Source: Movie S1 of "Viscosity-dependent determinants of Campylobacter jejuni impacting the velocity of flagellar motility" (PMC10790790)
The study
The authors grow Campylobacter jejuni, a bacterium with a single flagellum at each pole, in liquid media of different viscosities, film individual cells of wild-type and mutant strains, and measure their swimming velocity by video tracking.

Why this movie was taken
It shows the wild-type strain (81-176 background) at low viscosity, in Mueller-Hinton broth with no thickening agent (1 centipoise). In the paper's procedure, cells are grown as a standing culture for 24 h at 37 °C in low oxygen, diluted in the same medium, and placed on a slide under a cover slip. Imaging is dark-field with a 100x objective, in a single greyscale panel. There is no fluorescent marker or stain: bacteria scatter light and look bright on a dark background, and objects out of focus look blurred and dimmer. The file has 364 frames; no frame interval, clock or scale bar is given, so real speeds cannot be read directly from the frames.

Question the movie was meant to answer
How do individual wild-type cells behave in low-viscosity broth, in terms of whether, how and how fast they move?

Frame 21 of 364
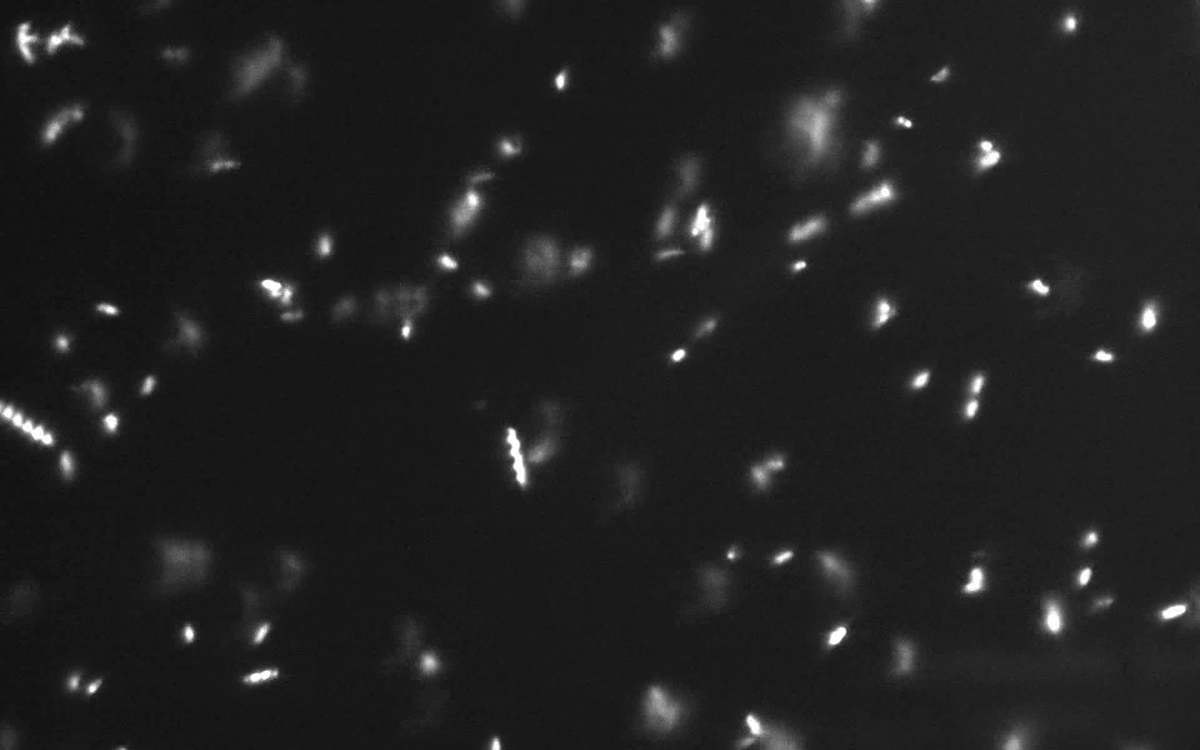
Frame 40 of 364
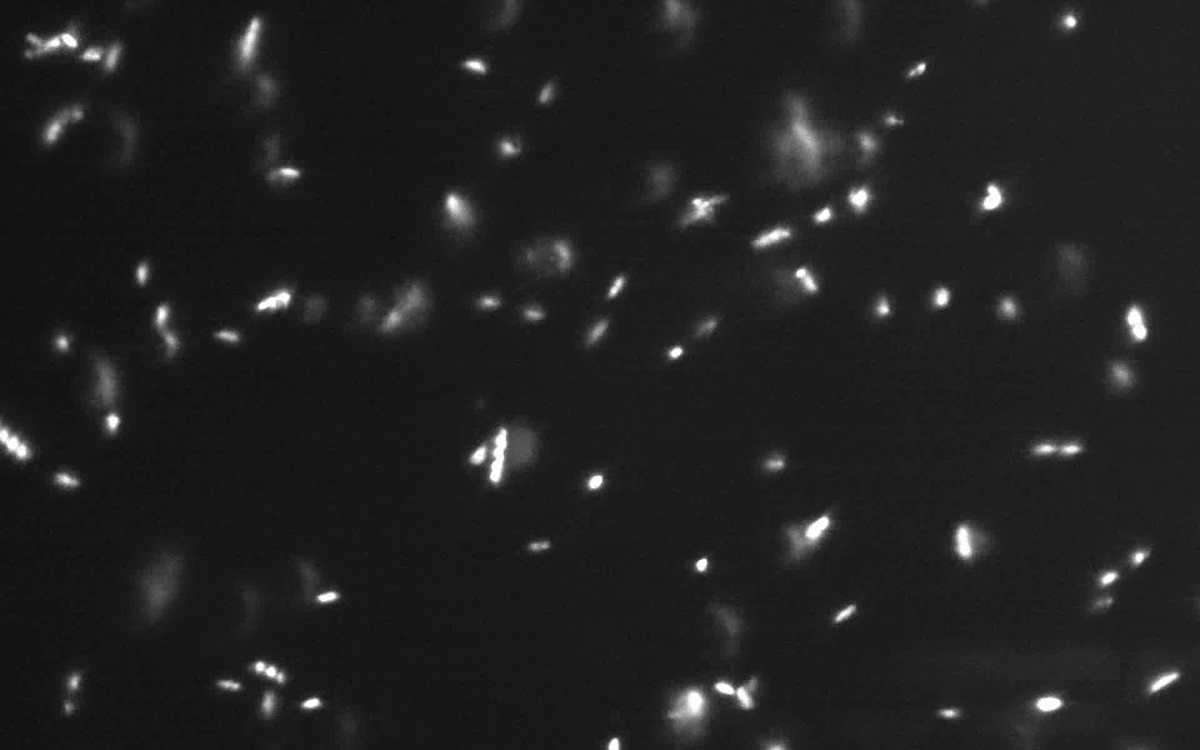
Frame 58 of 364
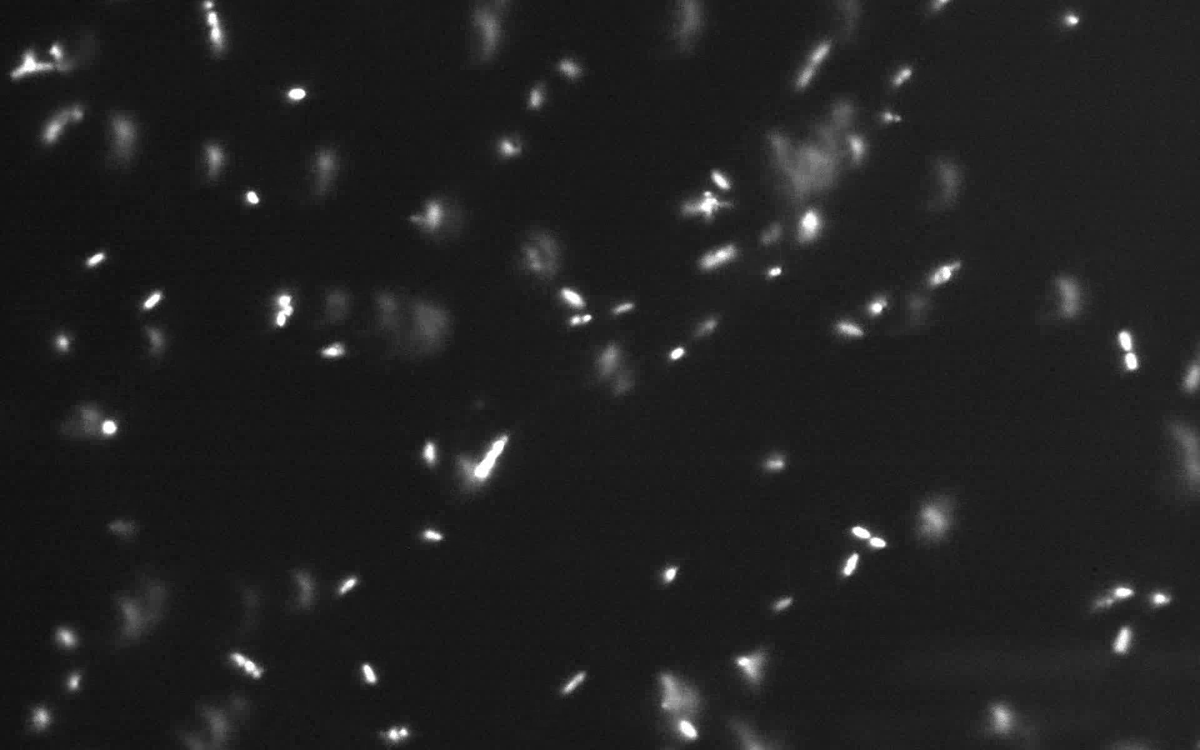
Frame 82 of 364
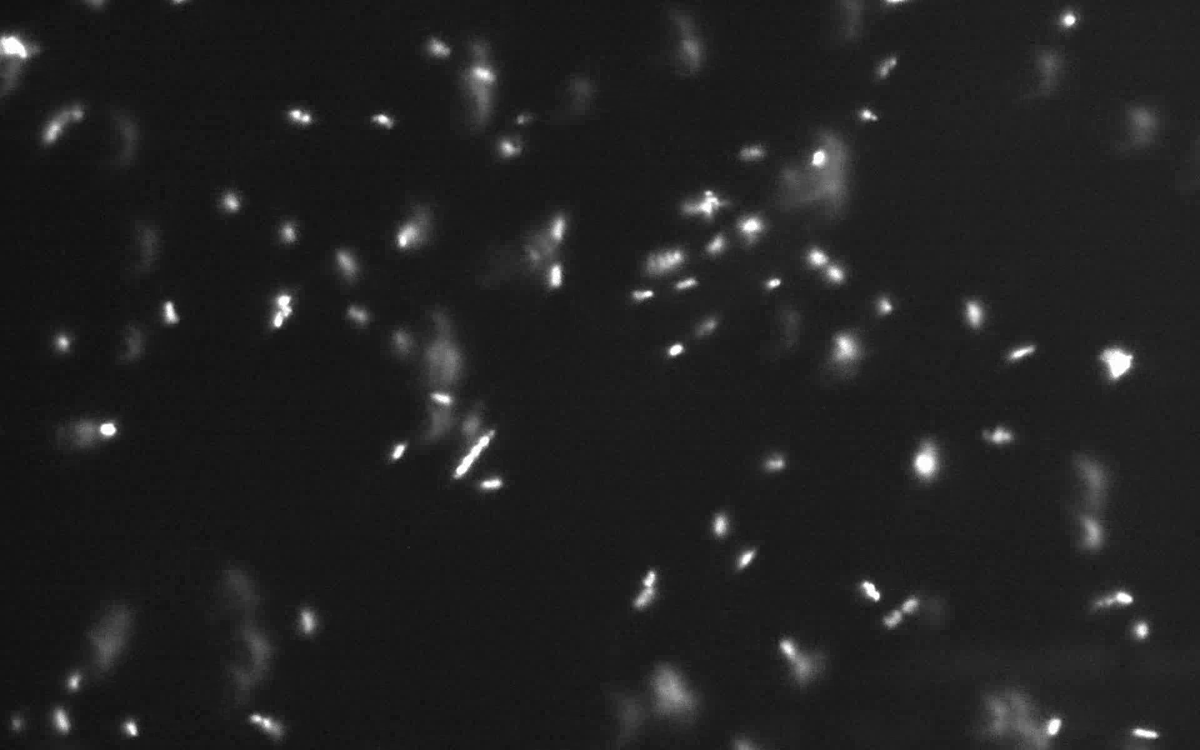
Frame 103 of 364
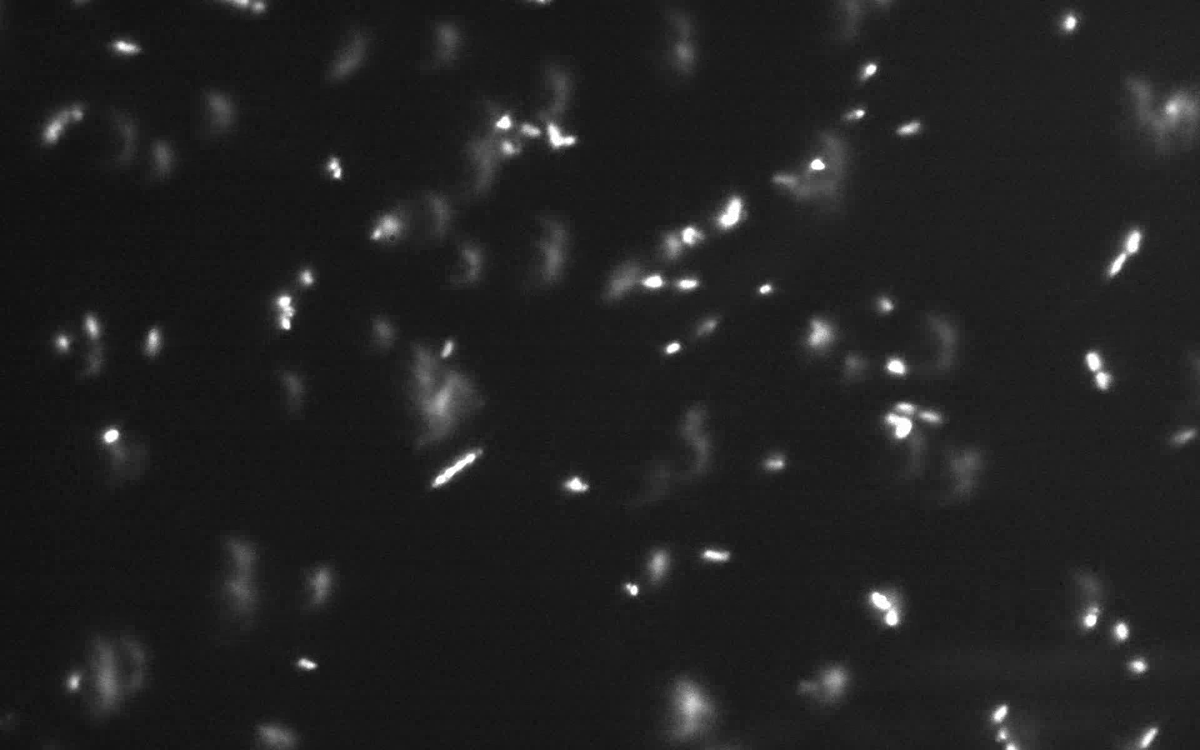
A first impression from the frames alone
Widely spaced pairs hold one similar separation with nothing visible between the bodies. Frames: in each pair, two short bodies lie roughly 2.5 body lengths apart (approximate contact-sheet reading). They keep that spacing within about 10-20% over many sampled frames while they translate and rotate. The first pair moves toward the right, against the prevailing slow leftward drift, and then almost halts with its spacing kept. Similar spacing in separate pairs is hard to explain by chance. The gap is longer than one cell body, so incomplete division, favoured in the notes, fits poorly. Inference: daughters or neighbours may be held by entangled polar flagella, a thin envelope or DNA thread, or a faint cell middle that scatters little. Each filament in this species is a few micrometres long, so flagellar linkage is geometrically plausible.

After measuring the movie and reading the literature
Some Campylobacter cells travel as spaced pairs
In one film of wild-type Campylobacter in plain broth, eight pairs of short cells kept a nearly steady gap while they moved and turned; what links them is not seen, though their own tail filaments are the leading candidate.

What links these cells was not tested: there is no labelled filament and no aflagellate film, and pixel averaging had no control showing that a filament would be visible. The claim kept is therefore narrow.

In one film of wild-type Campylobacter in plain broth, eight hand-picked mobile pairs of short rods kept their separation with a spread of 10% or less. They include the three the first reader named. Pair 1 holds 45.0 +- 2.2 px for 50 frames, turns 71 degrees and moves right against the drift. Pair 2 holds 50 +- 4.8 px and is often defocused. Pair 3 stays mostly at 38-41 px until another rod touches it. Across pairs the spacing runs from 38 to 50 px, so it is similar but not a single value. Some tracks are short, and carrying pair 1 on to frame 208 rests on eye.

The chance test is mixed. Counting pairs steady within 3 px gives 22 of 89 at 30-50 px and 6 of 488 at 60-110 px. A relative criterion nearly removes that contrast: 13 of 57 at 28-52 px against 31 of 197 at 80-110 px. At least six of those 13 are dots of long chains. Seven of eight selected pairs point along their common axis, but four of about seven non-chain automatic entries do not. Individual long tracks are the stronger evidence.

Elsewhere, the vidA vidB film at 1 cP has one tracked pair and one triplet seen by eye. The WT+VidB film has one pair that crosses a sparse field for about 315 frames, moving along its axis at 4.8 px per frame against 0.5 sideways. That pair is closer, at 33 px, and may be an unfinished division. The vidA film and the 40 cP film give no usable negative.

Flagellar linkage is the leading cause, about 50%. One electron micrograph of wild type at 1 cP in the source paper shows a polar filament running between two cells about two body lengths apart; accidental contact on the grid is possible. Filament length fits. A faint empty cell middle remains possible: pair 1 and the fixed central pair have slightly more light in the gap than halos predict, while five other pairs show no clear excess.

The nearest paper opened describes motile flagella-connected cell-trains in a cj1387c mutant. What is left as new is spaced moving pairs in wild-type broth, tracked over frames. Source Figs 3-9 were not opened; no tool calls remain.

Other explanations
1. One elongated cell or chain with a faint, emptied middle: about 0.2. For: alignment in 7 of 8 selected pairs, extra gap signal in P1 and the fixed pair, long chains in the same movie, known stationary-phase filamentation (PMC4485223, abstract only). Against: pair 3 is not aligned; no clear gap excess in five pairs.
2. Incomplete division: about 0.1. Fits touching objects at 18-24 px and perhaps the WT+VidB pair, whose bodies nearly touch. Poor fit where the clear gap is about a body length or more.
3. DNA or another extracellular thread: about 0.1, untested.
4. Chance neighbours, shared flow or sticking: about 0.1 overall, and likely for some entries. For: the relative-criterion count hardly falls with distance, and several tracks are short. Against: absolute-criterion count 22/89 vs 6/488; pair 1 moved together against the drift for 50 frames; one pair crossed a sparse field for about 315 frames.
5. Double image or codec ghost: very unlikely; the two bodies differ in shape and focus, and other cells in the same frames have no partner.

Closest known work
PMC4519771 (opened, passages): cj1387c mutant of NCTC 11168 forms trains of up to four cells connected by flagella, motile, resistant to vortexing, lost without flagellins, kept with paralysed flagella. Same: connected motile cells. Left as new: pairs in wild-type 81-176 broth, with separation tracked over frames (8 pairs, 1 movie); not shown to be the same link.
PMC12445086 (opened, passages): filaments average 3-4 um, which fits the gap; no pairs in passages seen.
Abstracts only, not opened: PMC6767375 (unseparated chains in amiA mutants that lack flagella), PMC4485223 (stationary-phase filamentation), PMC7332011 (two opposed flagella), PMC3228812 (division placement).

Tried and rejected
One preferred separation: not supported (38-50 px in the main movie). Bridge seen by median stacking: inconsistent, no positive control. Automatic rigid-pair counts as a census, and their 6.5 deg alignment: rejected, because chain dots dominate; in vidA vidB five of the nine listed rigid entries are one chain. Fixed central pair: immobile, set aside. Absence at 40 cP and in vidA: too few moving cells tracked or present. Cell plus speck in vidA, 34.5 +- 1.3 px: identity unknown. Tail of the automatic WT+VidB track after about f315: not trusted. Two seeds lost in a check.

